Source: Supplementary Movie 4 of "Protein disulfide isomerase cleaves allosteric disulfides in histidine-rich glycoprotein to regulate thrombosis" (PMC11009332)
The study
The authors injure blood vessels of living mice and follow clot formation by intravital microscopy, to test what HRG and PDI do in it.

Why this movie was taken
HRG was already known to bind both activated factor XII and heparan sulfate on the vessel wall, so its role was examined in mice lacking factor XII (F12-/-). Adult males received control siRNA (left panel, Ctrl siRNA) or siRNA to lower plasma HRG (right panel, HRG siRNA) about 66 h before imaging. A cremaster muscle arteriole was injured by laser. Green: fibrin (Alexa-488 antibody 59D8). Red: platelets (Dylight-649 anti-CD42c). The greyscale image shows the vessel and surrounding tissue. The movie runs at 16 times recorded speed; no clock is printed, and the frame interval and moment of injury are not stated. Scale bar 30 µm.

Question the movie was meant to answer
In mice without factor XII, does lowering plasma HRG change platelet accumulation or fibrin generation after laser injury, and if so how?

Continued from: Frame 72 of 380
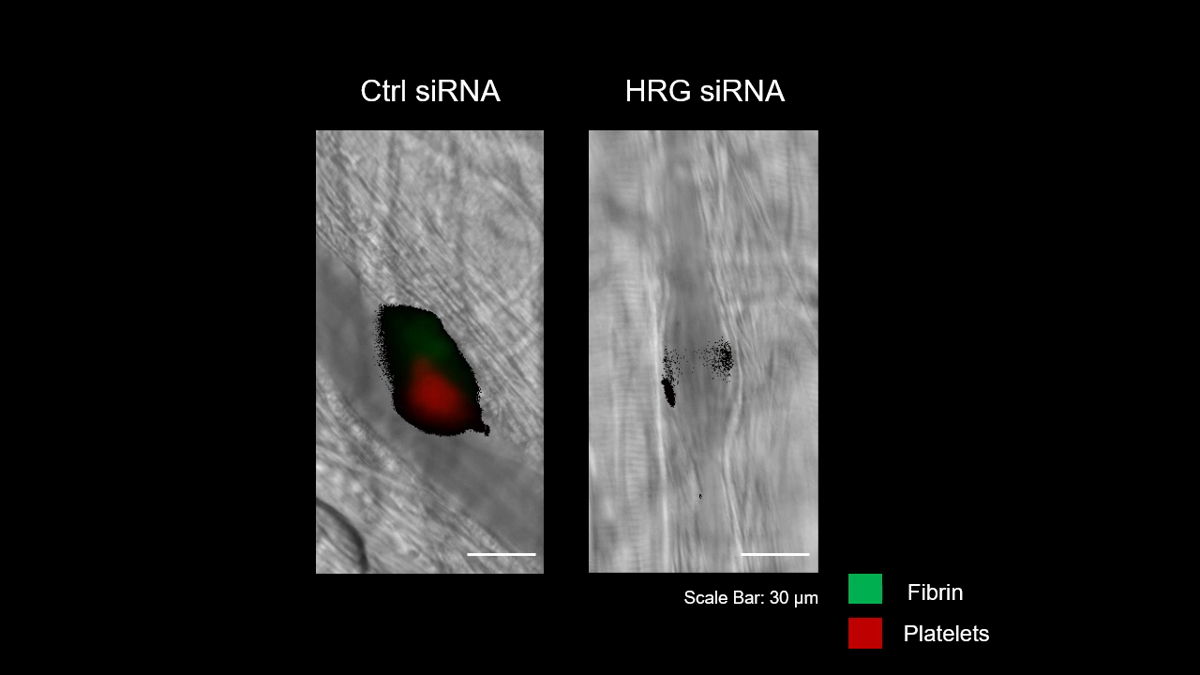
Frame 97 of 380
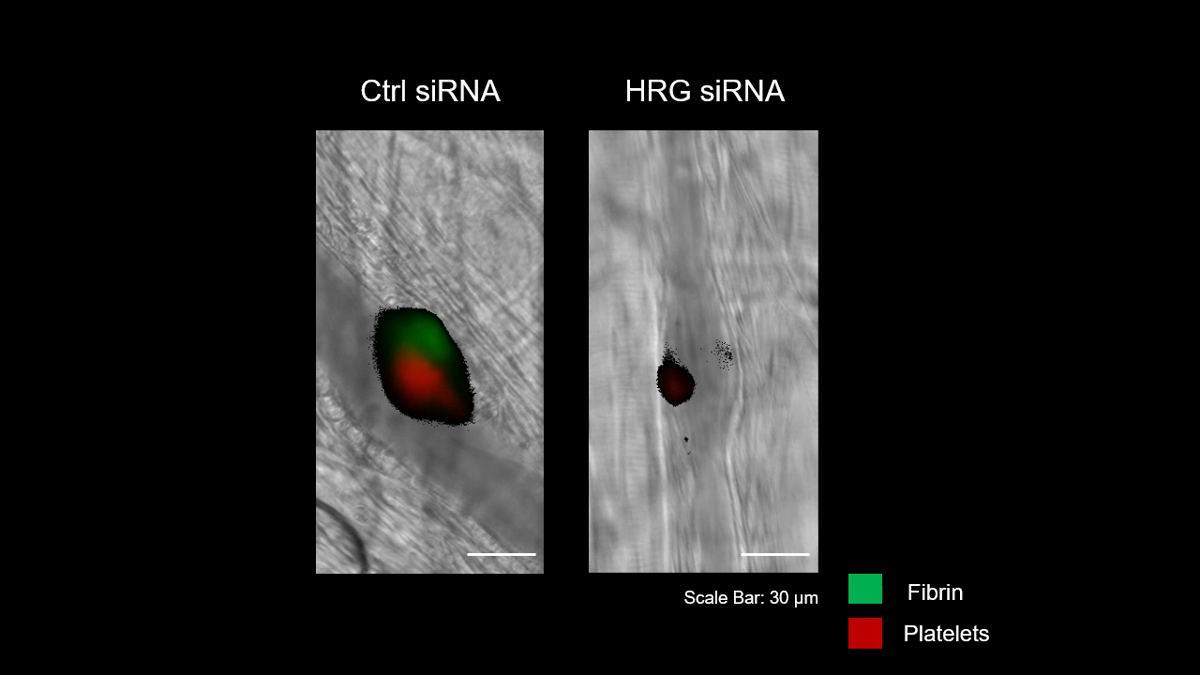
The control arteriole is now clearly making fibrin: 59D8 brightens steadily and its bright region broadens in the part of the clot that stayed on the wall after the embolus. Fixed light from damaged tissue should not keep rising, so this largely settles my doubt and shows thrombin acting without factor XII, probably started by tissue factor. Platelets first spread downstream, then that end abruptly pulls back several micrometres while the core beside the fibrin stays bright. Loosely held outer platelets were probably shed, or drawn in by contraction; fibrin may be helping the core hold.

In the HRG siRNA arteriole, the remnant breaks down to a faint trace, then platelets rebuild a compact clump with rising anti-CD42c. A piece appears just downstream of the elongated clump, then vanishes, probably a small embolus caught leaving. The wall still recruits platelets but shows no convincing fibrin. This contrast does not favour HRG as a brake so far, though injury size and clot history could explain it.

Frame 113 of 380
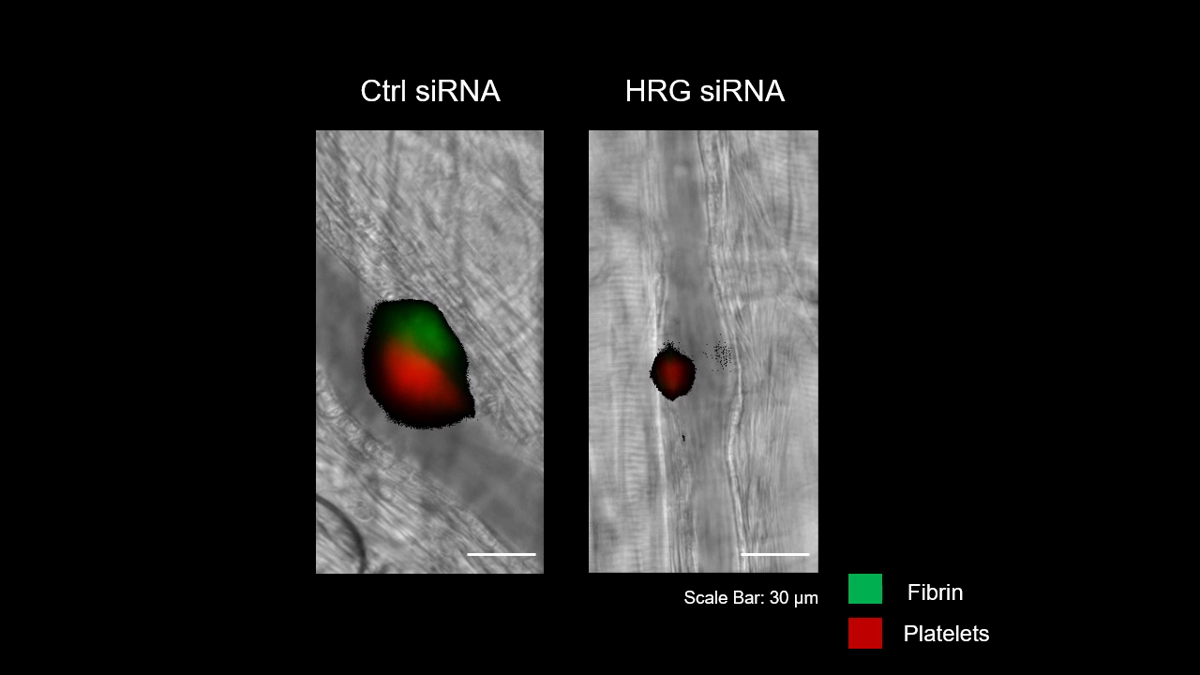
The control clot has entered a phase of steady growth: platelets pile onto its lumen-facing side, so it swells about 5 µm further into the arteriole while anti-CD42c roughly doubles and spreads through the core. The downstream end now keeps its place instead of shedding. 59D8 keeps rising in the wall-side, upstream part, by more than a third, so thrombin is still acting while platelet recruitment runs ahead of fibrin. This layout would fit thrombin being generated near the injured wall and activating platelets further out, with fibrin probably helping to anchor the base.

In the HRG siRNA arteriole, the platelet clump briefly stretches a few micrometres downstream, then loses or draws in that tip. It rounds up and its anti-CD42c brightens, suggesting recruitment and tighter packing, although sharper focus may add some brightness. The speckled signal across the lumen only flickers, and 59D8 in the clump itself is barely above nothing, so fibrin remains unconvincing. The gap still runs against HRG acting as a brake, but one vessel per condition cannot establish the cause.

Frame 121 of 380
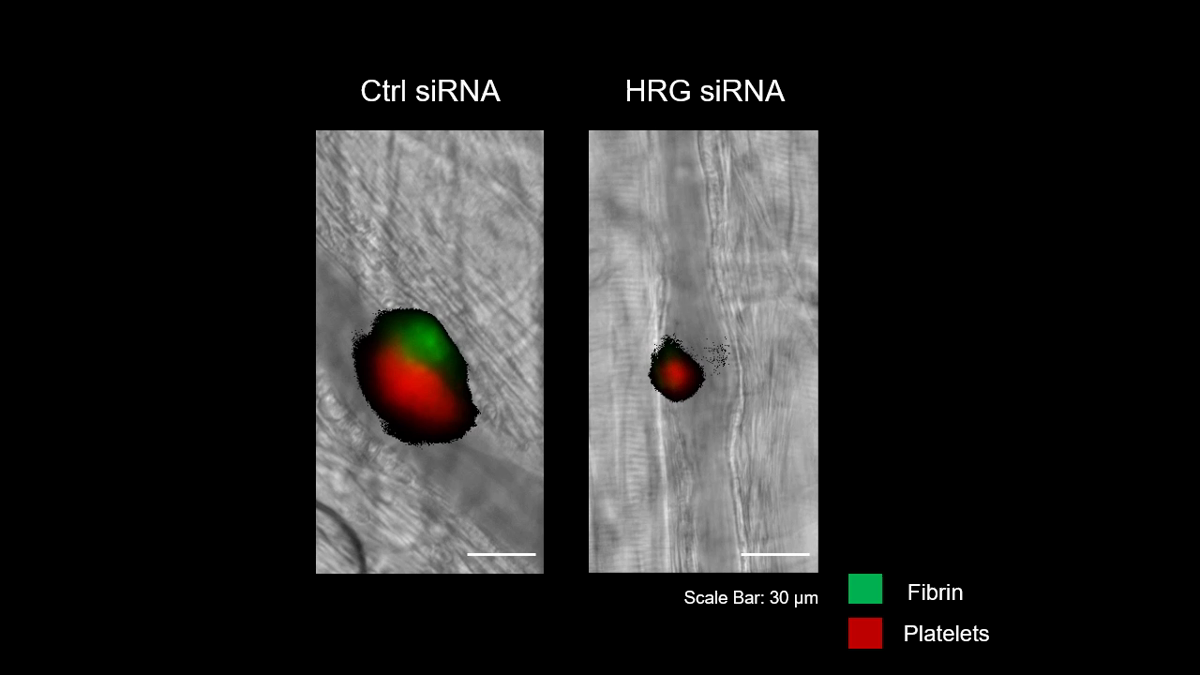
The control clot is still gaining platelets. Anti-CD42c brightens by about a third and spreads, and the mass bulges several micrometres further into the lumen and downstream, with no sudden loss. The upstream edge and the 59D8 centre shift about 4 µm along the vessel, but the surrounding muscle moves the same way by more than 2 µm, so most of this is tissue movement and not a sliding or contracting clot. The fibrin region keeps its area and its total 59D8 edges up, with a brighter centre. Fibrin formation has slowed while platelets continue to pile on, mostly downstream of it.

In the HRG siRNA arteriole, the platelet clump widens by about 4 µm into the lumen and its anti-CD42c core brightens, so recruitment outweighs loss. Its upstream rim shows a trace of 59D8, possibly the first fibrin in this clot, but still faint. The signal across the lumen fades and returns, so it remains flicker. Both clots are growing, and the control clot remains much larger.

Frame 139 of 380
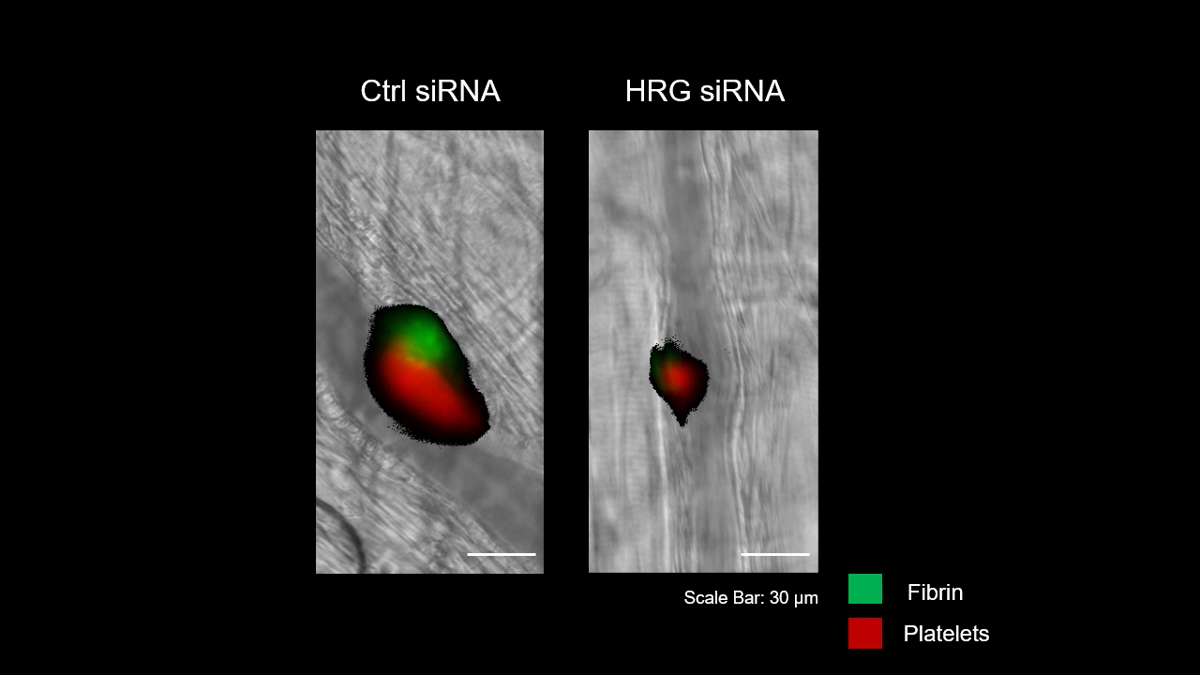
The control clot gained platelets, then lost some from its surface while its fibrin-rich base stayed attached. Platelets first extended the mass downstream and into the lumen, with a brighter, wider anti-CD42c core. Late in the interval the lumen-facing side and tip drew back by about 5 µm, the core narrowed, and about a quarter of the peak anti-CD42c was gone. Shear probably stripped loosely held outer platelets, although contraction could also tighten the mass. The 59D8 centre holds its place and total 59D8 rises by about a fifth, so fibrin keeps forming as platelets leave. Unlike the earlier washout, most platelets remain, consistent with fibrin stabilising the core.

In the HRG siRNA arteriole, platelets draw out into a downstream tip; a tiny piece lay just beyond it, then was gone, probably shed as an embolus. The clump is slightly larger, and 59D8 along its wall-side, upstream rim nearly doubles. That makes early fibrin more credible, while the signal across the lumen has nearly vanished. Lower HRG still shows no visible increase in clotting here.

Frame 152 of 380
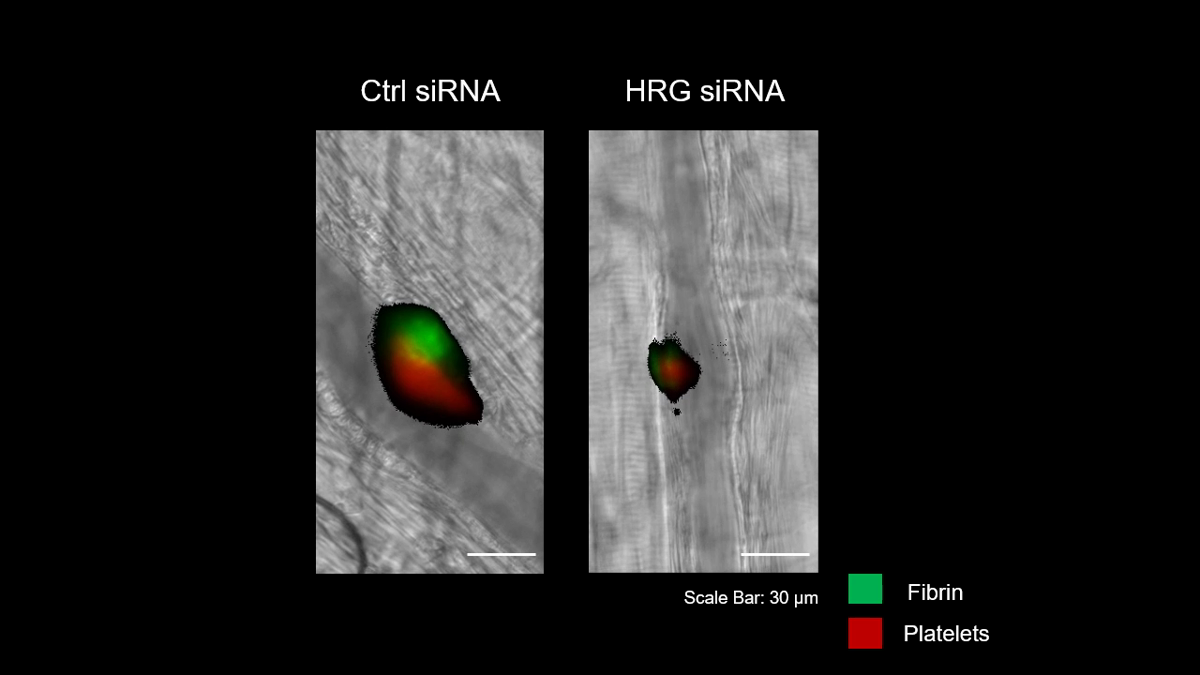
Both clots turn from gaining to losing platelets, while their 59D8 signal stays or rises. In the control arteriole, anti-CD42c fades gradually by more than 40% and the core narrows as the lumen-facing edge retreats by another 5 µm or so. Contraction alone should concentrate the platelet signal rather than dim it, so net shedding by flow now looks the better explanation. The downstream end draws to a point and then shortens abruptly, probably losing loosely held platelets. The fibrin-rich base neither shrinks nor moves, so it is probably helping to hold the remaining core. In other work with this model, blocking thrombin destabilises the clot (PMC6899896).

In the HRG siRNA arteriole, platelets first keep accumulating and a little piece appears beyond the tip. Then anti-CD42c falls by more than half in about seven frames: fragments lie downstream, a blunt tongue of platelets pushes out, and it shrinks away while the body narrows. This looks like rapid shedding in several pieces rather than one washout. The 59D8 along the wall-side rim rises by about a quarter as platelets go, strengthening the case for real fibrin. Lower HRG still shows no gain in platelets or fibrin over the control.

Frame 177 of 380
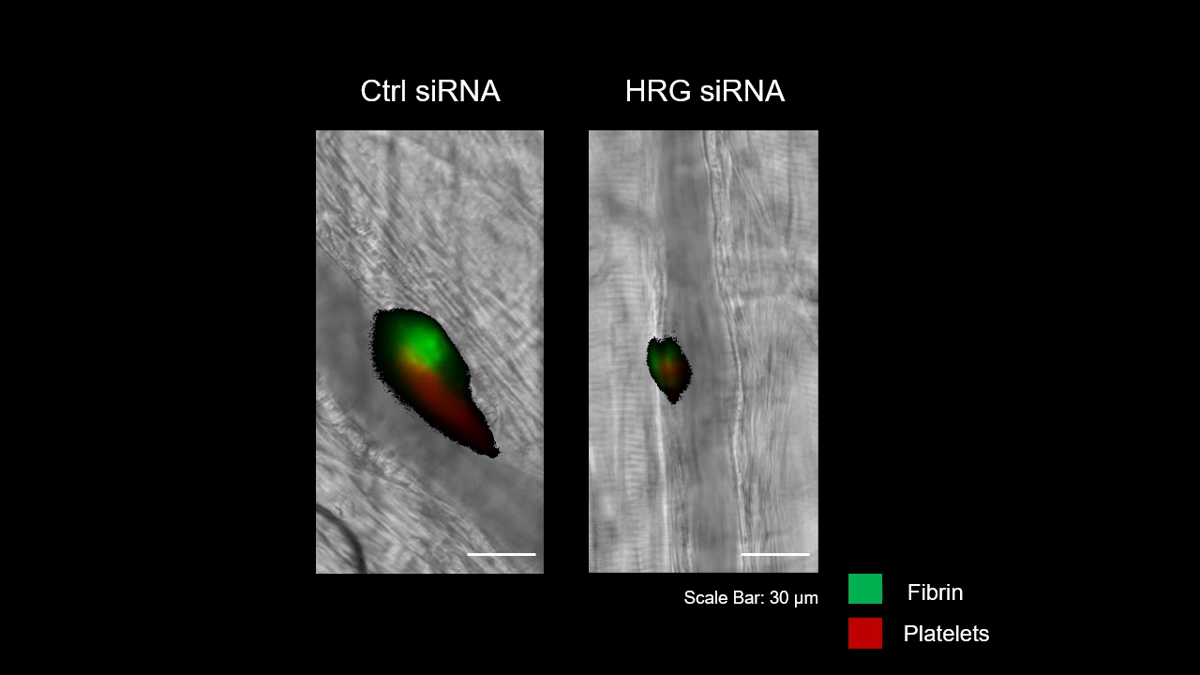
The control clot is losing platelets and being drawn out along the wall, while its fibrin holds. The lumen-facing side retreats by roughly 5-10 µm as a tapering tail lengthens by about 15 µm downstream, with one brief shortening on the way. Flow is probably dragging loosely packed platelets into the tail and stripping others off. Stretching alone could dim anti-CD42c by thinning the mass, and bleaching may add to it, but the shrinking outline favours real loss. A long tail also preceded the earlier embolus; this time the base has not slid, and no washout has followed. 59D8 stays in place with a slightly brighter centre, from a little new fibrin, contraction, or a thinner platelet cover.

In the HRG siRNA arteriole, the clump keeps shrinking and its anti-CD42c halves. A speck appears well downstream, then is gone, consistent with continued small emboli. The wall-side 59D8 rim now rivals the platelet signal, both because platelets left and because fibrin rose: total 59D8 is up by a quarter and its brightest part by more. Thrombin is evidently still active here, later than in the control, where 59D8 gains only a few per cent. Lower HRG still shows no gain in either over the control.

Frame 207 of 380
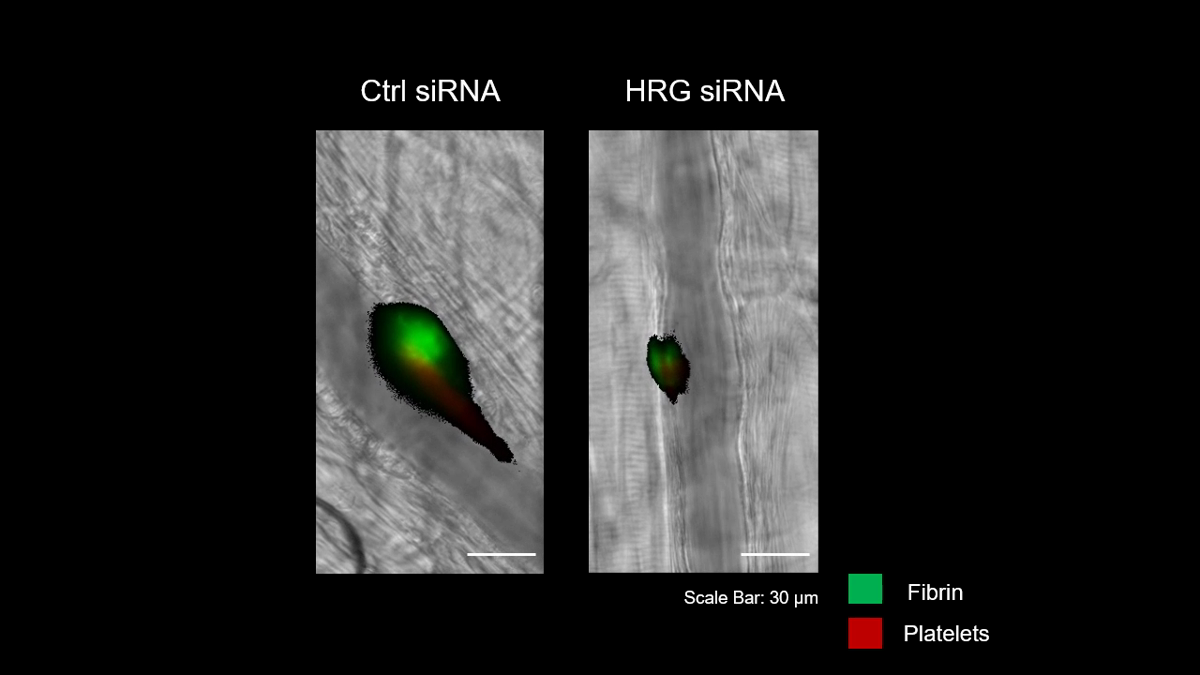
The control clot is being worn down to its fibrin-rich base as flow erodes the platelets downstream. The tail first lengthens, then shortens by several micrometres while tiny specks lie just beyond its tip, and these soon disappear. This is the first sight of probable fragments leaving this clot, and it supports shedding over contraction. The tail then reaches out again as a thin, knobbed strand, probably from remaining platelets being pulled downstream, since anti-CD42c keeps dimming and its band narrows, with no sign of net recruitment. Bleaching may add to the dimming. The 59D8 region holds its place, looks slightly broader and gains about a tenth, so some fibrin is still forming without factor XII.

In the HRG siRNA arteriole, the clump keeps nearly the same outline while its anti-CD42c fades further and its wall-side 59D8 rises by about a fifth, so fibrin is growing as platelets leave. The vessel itself is slowly relaxing: its lumen widens and darkens as red cells refill it. Lower HRG still shows no increase in either marker over the control, within this single pair of vessels.

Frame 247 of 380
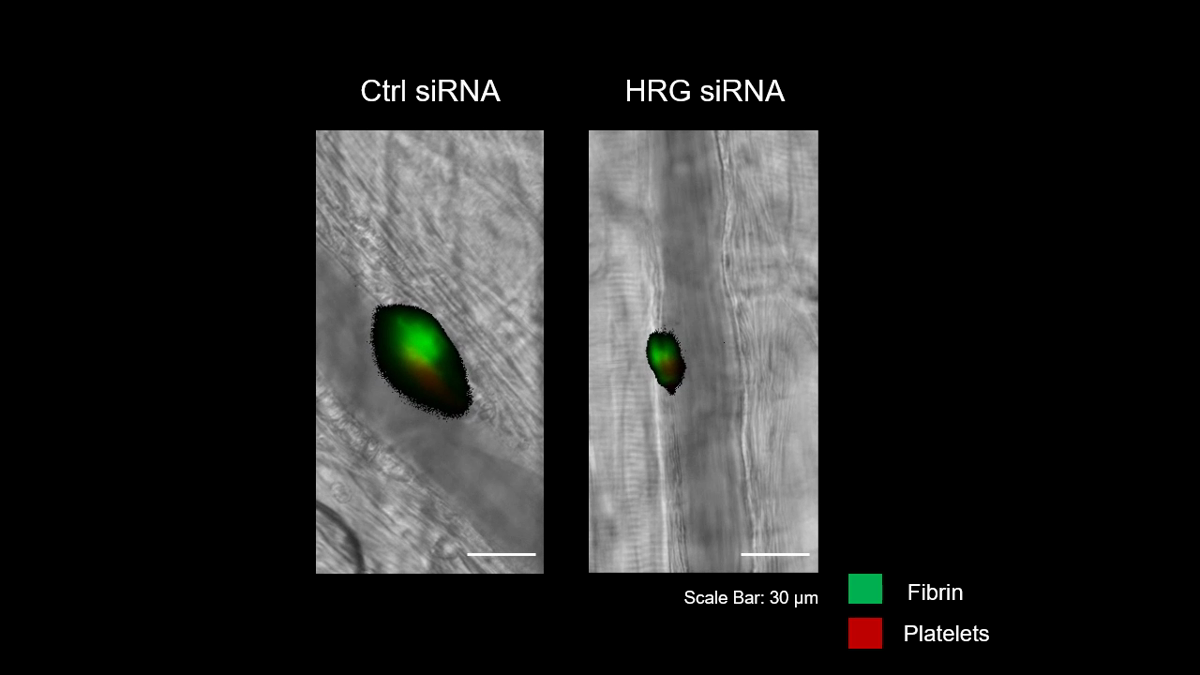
The control clot has shed its platelet tail, but its fibrin-rich body stays on the wall. The tail first thins into a beaded strand, which suggests platelets held by only a few contacts, and then most of it goes at once. Specks lie briefly beyond the remaining nub before it too disappears, leaving a blunt end roughly 25 µm short of the old tip. Contraction would not explain beading and fragments, so flow probably snapped the strand. A long tail also preceded the earlier embolus, when nearly all the platelets went. This time the break came beyond the 59D8 region, as expected if fibrin now anchors the body. Anti-CD42c dims further while 59D8 creeps up; in the last frame both markers and the outline drop together, which is a focus step and not fibrin loss.

In the HRG siRNA arteriole, a downstream tip extends and goes, so platelet recruitment still looks weak. Its wall-side 59D8 rises by about a third. One sudden brightening is probably refocusing, but the rise is also gradual before and after it while platelets hardly change, so fibrin is still being added. Upstream, the lumen is back to about 28 µm, roughly twice its narrowest, as the constriction relaxes. The control retains far more fibrin, so this pair still gives no sign that lowering HRG promotes clotting without factor XII.

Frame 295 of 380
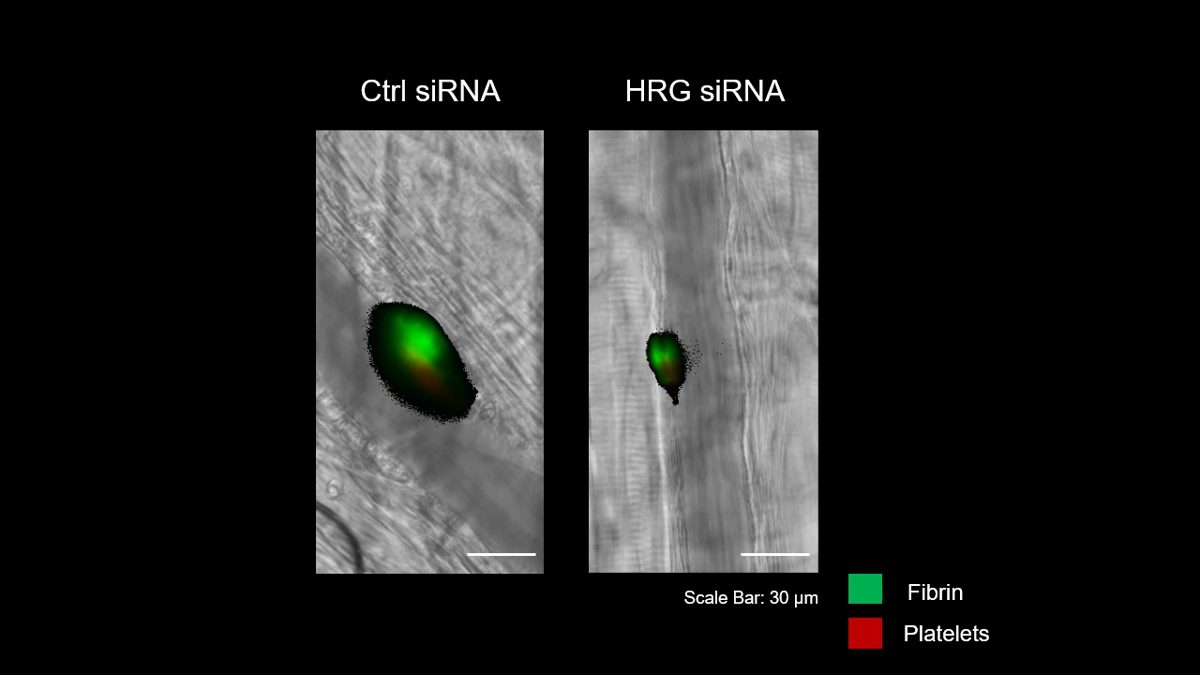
Both clots have settled into a late, fibrin-dominated state in which few platelets join or leave. In the control arteriole, no tail regrows from the blunt end and nothing visibly breaks away, as expected if the weakly held platelets have already gone and the rest are bound to fibrin or tightly packed. Anti-CD42c stays low beside the 59D8 region, which keeps its place. The clot's dim edge spreads by about 2-3 µm early on and then holds, but both markers brighten together within a few frames, so this is more likely a return of focus than new fibrin or platelets; afterwards 59D8 is flat. Fibrin formation here has probably reached balance or stopped.

In the HRG siRNA arteriole, the small clump keeps its outline while its wall-side 59D8 still creeps up, by about a seventh, so a little thrombin may remain active. A thin tip now reaches about 5 µm downstream, probably a few loosely tethered platelets, as earlier tips were short-lived. With the control at a plateau and the HRG siRNA clot gaining only slowly, the smaller clot is less easily blamed on a lag, though injury size could still explain it.

